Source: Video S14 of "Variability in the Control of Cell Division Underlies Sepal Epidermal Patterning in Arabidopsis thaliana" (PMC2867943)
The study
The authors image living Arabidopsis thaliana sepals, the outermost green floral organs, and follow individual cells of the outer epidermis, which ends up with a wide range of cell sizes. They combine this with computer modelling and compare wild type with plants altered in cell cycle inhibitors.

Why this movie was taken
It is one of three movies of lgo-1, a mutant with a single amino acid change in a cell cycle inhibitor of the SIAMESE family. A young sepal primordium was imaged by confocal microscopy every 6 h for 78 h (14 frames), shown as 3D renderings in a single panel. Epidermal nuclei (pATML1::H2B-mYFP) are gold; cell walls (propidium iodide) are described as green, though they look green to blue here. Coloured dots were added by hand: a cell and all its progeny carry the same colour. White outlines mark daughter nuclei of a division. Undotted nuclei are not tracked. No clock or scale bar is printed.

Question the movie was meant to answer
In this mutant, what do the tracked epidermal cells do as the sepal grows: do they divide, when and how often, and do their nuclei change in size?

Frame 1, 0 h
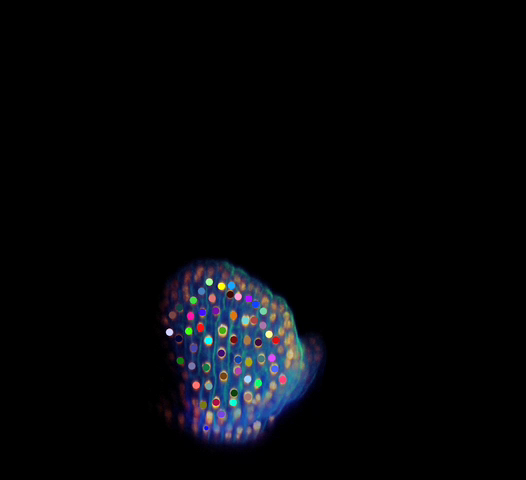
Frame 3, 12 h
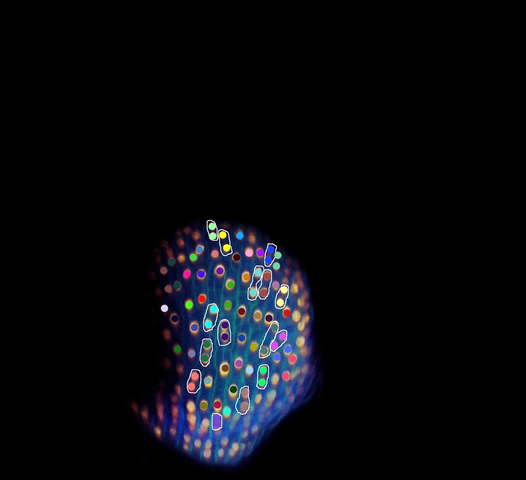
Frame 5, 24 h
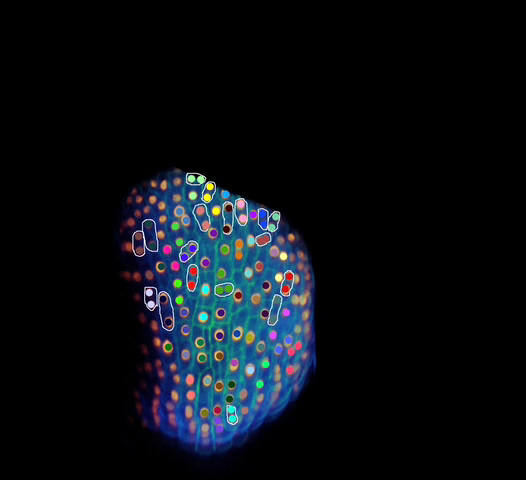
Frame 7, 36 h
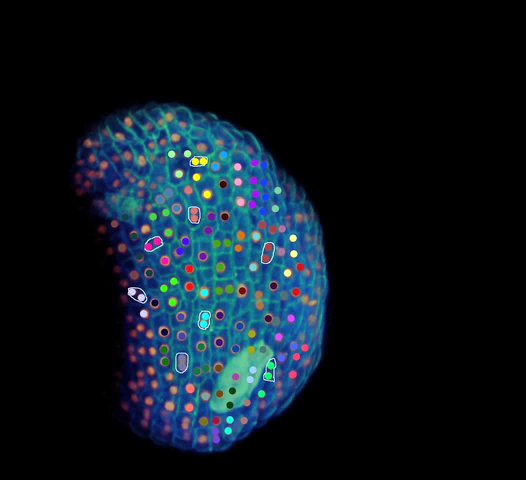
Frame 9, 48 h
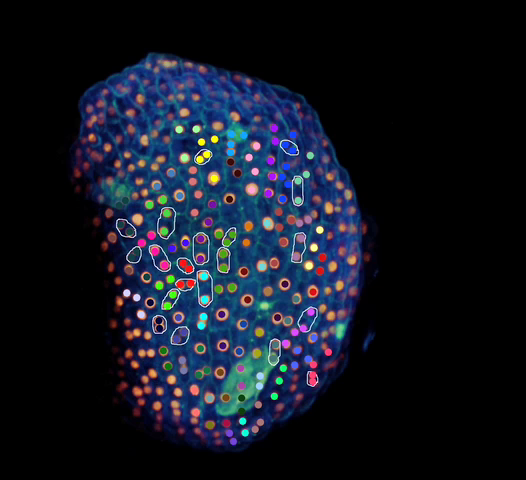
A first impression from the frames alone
A founder silent for about 36-42 h restarts and then cycles repeatedly. Seen: this founder first appears as two cells by 42 h; both daughters divide by 54 h, and a descendant pair appears again by 72 h. Each daughter therefore divided within at most about 18 h of birth, after a first wait more than twice as long. Inference: the delay was probably a reversible hold, such as a long G2, and not an early step into endoreduplication. In lgo-1 a weakened inhibitor might let cells leave a state that would become permanent in wild type.

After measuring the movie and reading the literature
A slow cell's late, then fast, divisions
One sepal cell in the mutant waited at least 36 hours before its first recorded division and then both daughters divided within 18 hours, but one cell in a normal sepal did the same and the paper already plots such long and short cell cycles.

What could not be tested comes first: neither movie nor paper gives DNA content or cell-cycle phase for this cell, so a G2 hold can be neither shown nor excluded. Late founders are also too few to compare genotypes.

The lineage itself is real. In this lgo-1 sepal one central founder, marked dark red, is a single nucleus for seven frames, two cells at 42 h, four at 54 h after both daughters divide, and five at 72 h. No earlier division was missed. It waited at least 36 h, then its daughters cycled in 6-18 h. It is late but not unique: 4 of 44 automatically scored founders had not divided by 36 h, and a fifth found by eye first divided at 54-60 h.

The proposed cause, a hold released because the inhibitor is weak, is not supported. Wild-type Video S3 has a founder that does the same: first division at 36-42 h, both daughters at 54-60 h. Counting all late founders that divided, the pattern occurs in 1 of 3 here, 0 of 2 in lgo-1 Video S13 and 1 of 6 in wild type. These numbers show only that it is not confined to the mutant. The authors' fitted lgo-1 distribution gives a 13% chance of a cycle of 36 h or more and 39% of 18 h or less, so about one such lineage per 54 founders is expected from independent draws. As the fit includes intervals of this kind, that is a consistency check.

Several measurements lean the other way. The nucleus was in the 91st-94th percentile in the last two frames before division, and the daughters' nuclei were large. The paper finds more 4C cells in lgo-1 sepals and suspects G2. My area measure does not register the halving at mitosis (ratio 1.02), so a modest 8C founder is not excluded either. Against a whole-wait G2 hold, the nucleus was of median size for the first 18 h, and SMR proteins are reported to slow G2 in roots, so the mutant should hold less.

The source paper does not single out this lineage, but its duration histograms reach beyond 36 h in both genotypes, the interval from start of imaging to first division is counted for wild type, and Figure 8F makes asynchronous cycles a principle. What is left as new is the order of intervals in one cell, shared with wild type. I rate it an ordinary example of known variability.

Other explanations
1. Reversible long G2 hold (about 15%). For: nucleus in the 91st-94th percentile in the two frames before division; lgo-1 sepals contain more 4C cells than wild type, which the paper thinks are mitotic cells in G2 (Fig 4I; leaves, Fig S2E). Against: nucleus was of median size for the first 18 h, so it does not look parked at full size for the whole wait; SMR proteins slow G2 in roots, so losing one should shorten it; wild type shows the pattern too. Untested: phase.
2. The founder was endoreduplicated (8C) and divided (about 7%). For: daughters' nuclei 115 and 127 px2 (82nd, 91st percentile), and the paper reports rare dividing endoreduplicating cells in wild type. Against: mother only 1.5 times the frame median, while late giant lgo-1 nuclei reach about 2.0 and the wild-type 'copper-rose' nucleus up to 2.6 before it divided. Not excluded: my area measure misses the halving at mitosis (median daughter/mother ratio 1.02 over 41 first divisions).
3. Annotation error or missed earlier division (about 3%): lineage dots were placed by hand, but the strip is continuous.
4. The third round may be a stomatal-lineage division; undecided, and irrelevant to the first two rounds.

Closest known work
Nearest: PMC2867943, the source (opened): variable cycle lengths plotted for lgo-1 and wild type, long first intervals counted, rare division of endoreduplicating cells noted. Left as new: only the order long-then-short in one named lineage, which wild type shares.
PMC5333958 (Meyer 2017, opened in passages): ATML1 level in G2 decides between division and endoreduplication, LGO acts downstream; an lgo mutant is live imaged. No late-restart lineages in the passages read.
PMC9505245 (Life 2022, opened in passages): SMR proteins retard G2 in root meristem cells; same protein family, other tissue, bulk EdU assay.
PMC10680605 (opened in passages): live imaging of lgo-2 sepal growth and cell size; no late-restart lineages in the passages read.
PMC5118908 and PMC2891705: seen as abstract openings only.

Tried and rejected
A generic disc detector gave many false hits and was replaced by colour matching. Automatic timing of aqua-green was wrong: checks put its first division at frame 6 or 9, but the frames show an outline at frame 5, so single automatic dates can be off by one or more frames; my earlier statement that dark red was among the last three is withdrawn. Teal looked like a second late founder (outline at frame 9), but three teal nuclei are already present at frame 8. Dark or bluish colours were left out of automatic counts. Two nuclear-area measures were inflated by touching sisters (frame 10 values unreliable) and redone skipping rays towards neighbours; it finds giant nuclei but not the halving at mitosis, so it was not used to assign phase. Wild-type aqua (48-54 h) was checked as a match but only one daughter re-divided soon. A genotype frequency comparison was dropped for lack of numbers.

